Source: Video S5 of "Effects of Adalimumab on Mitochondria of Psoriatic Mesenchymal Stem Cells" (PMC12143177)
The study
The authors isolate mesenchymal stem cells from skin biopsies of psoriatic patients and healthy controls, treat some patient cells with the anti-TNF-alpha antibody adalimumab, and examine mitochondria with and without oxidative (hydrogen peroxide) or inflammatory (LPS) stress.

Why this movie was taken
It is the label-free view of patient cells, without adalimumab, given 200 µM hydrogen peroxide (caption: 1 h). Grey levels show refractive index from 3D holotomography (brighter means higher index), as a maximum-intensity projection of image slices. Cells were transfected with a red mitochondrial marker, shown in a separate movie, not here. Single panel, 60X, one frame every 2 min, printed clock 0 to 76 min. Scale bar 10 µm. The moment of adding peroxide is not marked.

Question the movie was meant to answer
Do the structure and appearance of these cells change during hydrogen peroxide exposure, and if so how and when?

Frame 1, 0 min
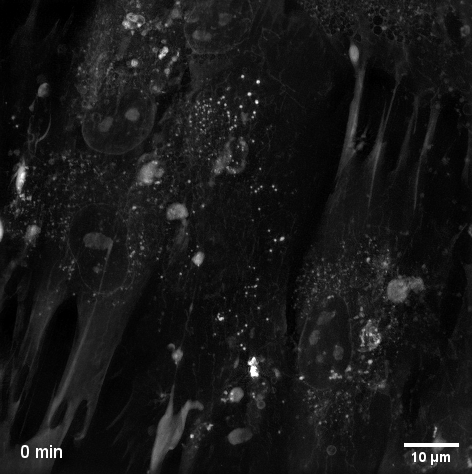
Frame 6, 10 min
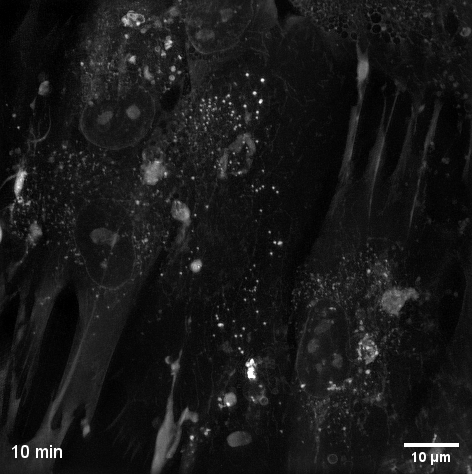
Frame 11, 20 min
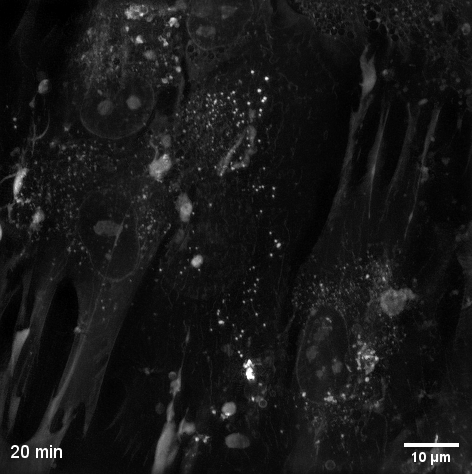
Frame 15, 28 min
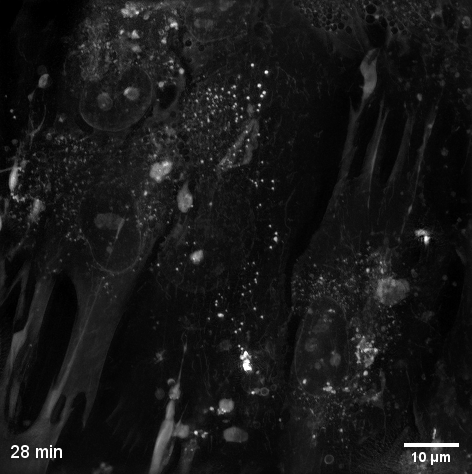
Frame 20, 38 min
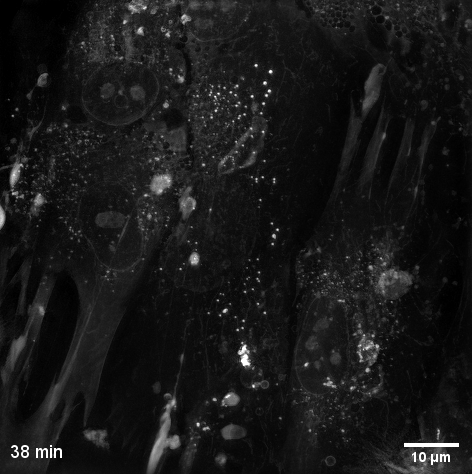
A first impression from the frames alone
The upper nucleus appears to rotate about 50 to 60 degrees while the cell stays spread. The frames show two nucleoli keeping roughly the same spacing. The line joining them turns progressively clockwise, from tilting up toward the central cell at 0 min to tilting down toward it at 76 min, and the nuclear rim stays smooth. Nuclear rotation driven by dynein or actin flow is known in other adherent cells. Here it coincides with local rebuilding of the border with the central cell, so asymmetric traction on one side of the nucleus could supply the torque (inference). Any link to peroxide or psoriasis is untested.

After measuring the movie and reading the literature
One cell's nucleus turned about sixty degrees
In 1 of 6 measured nuclei, two nucleoli and the fine inner texture turned together by about 60 degrees over 76 minutes, a behaviour already known from untreated cells that cannot be tied to peroxide or psoriasis here.

The decisive test, tracking in the 3D stack, cannot be run: only a flat projection is published. Within that limit the observation holds, in 1 of 6 nuclei measured.

The line through the two nucleoli of the upper-left nucleus swings clockwise by about 60 degrees in 76 min, while their spacing stays near 5 um (26.7-29.9 pixels). Two bodies moving inside a still nucleus could look similar, so I estimated rotation from nuclear texture, nucleoli masked and rim left out. It follows the nucleoli: 14 of 18 and 12 of 16 frame pairs agree within 5 degrees, with rank correlations of 0.83 and 0.67 using every pair. Ordinary correlation with every pair is lower, 0.53 and 0.41, because two fits fail at each lag. A synthetic 20 degree turn is recovered to within a few degrees, and the right nucleus in the same movie reads within 5 degrees of zero in 23 of 23 pairs. So this is not camera or stage rotation. The last third rests mainly on nucleoli.

Two corrections. The turn is not steadily progressive: 18 degrees forward by 16 min, about 12 back by 26 min, then about 57 forward. And the outline rounds up from a bean shape, so the body is not purely rigid; some tilt may be mixed in.

The proposed cause is untested. The gap beside the nucleus and its angle both rise (0.71), but their step changes do not correlate (0.07), and the gap opens mainly after the fastest turning. Rolling along the border fits the total travel but not the timing. Dynein or actomyosin driving is inference from other cells.

No other movie opened shows a turn of this size (0 of 4). One nucleus in LPS-treated patient cells drifts about 20 degrees in 134 min with unsteady spacing; nuclei in S1, S9 and S3 show net changes of 4, 13 and 2 degrees the other way. Without an untreated movie, neither peroxide nor psoriasis can be assigned, and the other three peroxide nuclei measured hardly turn.

The source paper concerns mitochondria and does not describe nuclear motion; all four figures were opened, and only Figure 2a shows this experiment, as small first and last frames. The phenomenon is known: a 60x holotomography study quantified whole-nucleus rotation in unperturbed mouse stem cells, at 0.2-13 degrees per minute with pauses and one reversal, and Caco-2 nuclei turn about 50 degrees per hour. What is left as new is one nucleus in another cell type: a clean, ordinary example.

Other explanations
1) Nucleoli moving inside a still nucleus: about 5%; masked texture follows them (14 of 18 and 12 of 16 pairs within 5 deg). 2) Mainly tilting: about 5%; spacing stays 26.7-29.9 px through 60 deg; a smaller added tilt is open and needs the 3D stack. 3) Stage, camera or splice: excluded for angle (right nucleus, 23 of 23 pairs within 5 deg); the frame 13-14 jump affects position only. 4) Torque from rebuilding of the border with the central cell (the first reader's cause): about 15%, one event. For: level correlation of gap area and angle 0.71, and the border does change beside the nucleus. Against: change-on-change correlation 0.07, and the gap opens mainly after frame 30 while the fastest turning is before. The gap measure is a crude dark-pixel count, and it cannot test force. 5) Rolling along the border: total travel (6.5 um over a roughly 7 um radius, about 53 deg) fits, timing does not: more than half of the travel comes before frame 14, nearly all net turning after. 6) Peroxide effect: about 5%, untestable: no untreated movie, addition time unmarked, and the other 3 peroxide nuclei measured turn 13 deg or less. 7) Pre-division turning as in PMC6922317: possible; no rounding up of the cell in 76 min.

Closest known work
Nearest: PMC6922317 (opened; Sandoz et al. 2019), 60x rotating-arm holotomography of living mouse embryonic stem cells and preadipocytes. Same: label-free view of the entire nucleus turning with membrane and nucleoli; 0.2-13 deg/min, pauses and bursts, and one direction reversal, in its most limited rotation. Differs: unperturbed mouse cells, 80-700 deg over 45 min to 10 h, premitotic in the stem cells; here one human skin MSC under peroxide, about 60 deg. It also cites rotation since the 1950s, a dynein role and rotation in fibroblast migration (those papers not opened). PMC12387757 (opened at passages): isolated Caco-2 nuclei turn clockwise at about 50 deg/h through actomyosin; similar speed, but persistent, one-way and epithelial. PMC6237597 (not opened, abstract): actomyosin-linked nuclear rotation in Caco-2. Searches for rotation in MSCs or under peroxide found nothing relevant, weak evidence. Left as new: only the cell type and setting, in one nucleus.

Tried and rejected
Rolling along the border (timing does not match). Border-gap area as driver (changes correlate 0.07). Patch phase correlation for drift: unstable over granule-rich areas and late in the movie, used only to spot the frame 13-14 jump. Nucleolus tracking of the right S5 nucleus jumps 8-14 deg near the end, when one nucleolus is captured by a bright spot; texture reads 0-2.5 deg in those pairs. Nucleolus tracking of the lower-left S5 nucleus fails late (spacing jumps to 46 px). The bright dot and ring over the upper nucleus do not keep their place relative to the nucleoli and were not used; probably cytoplasmic objects above or below it.

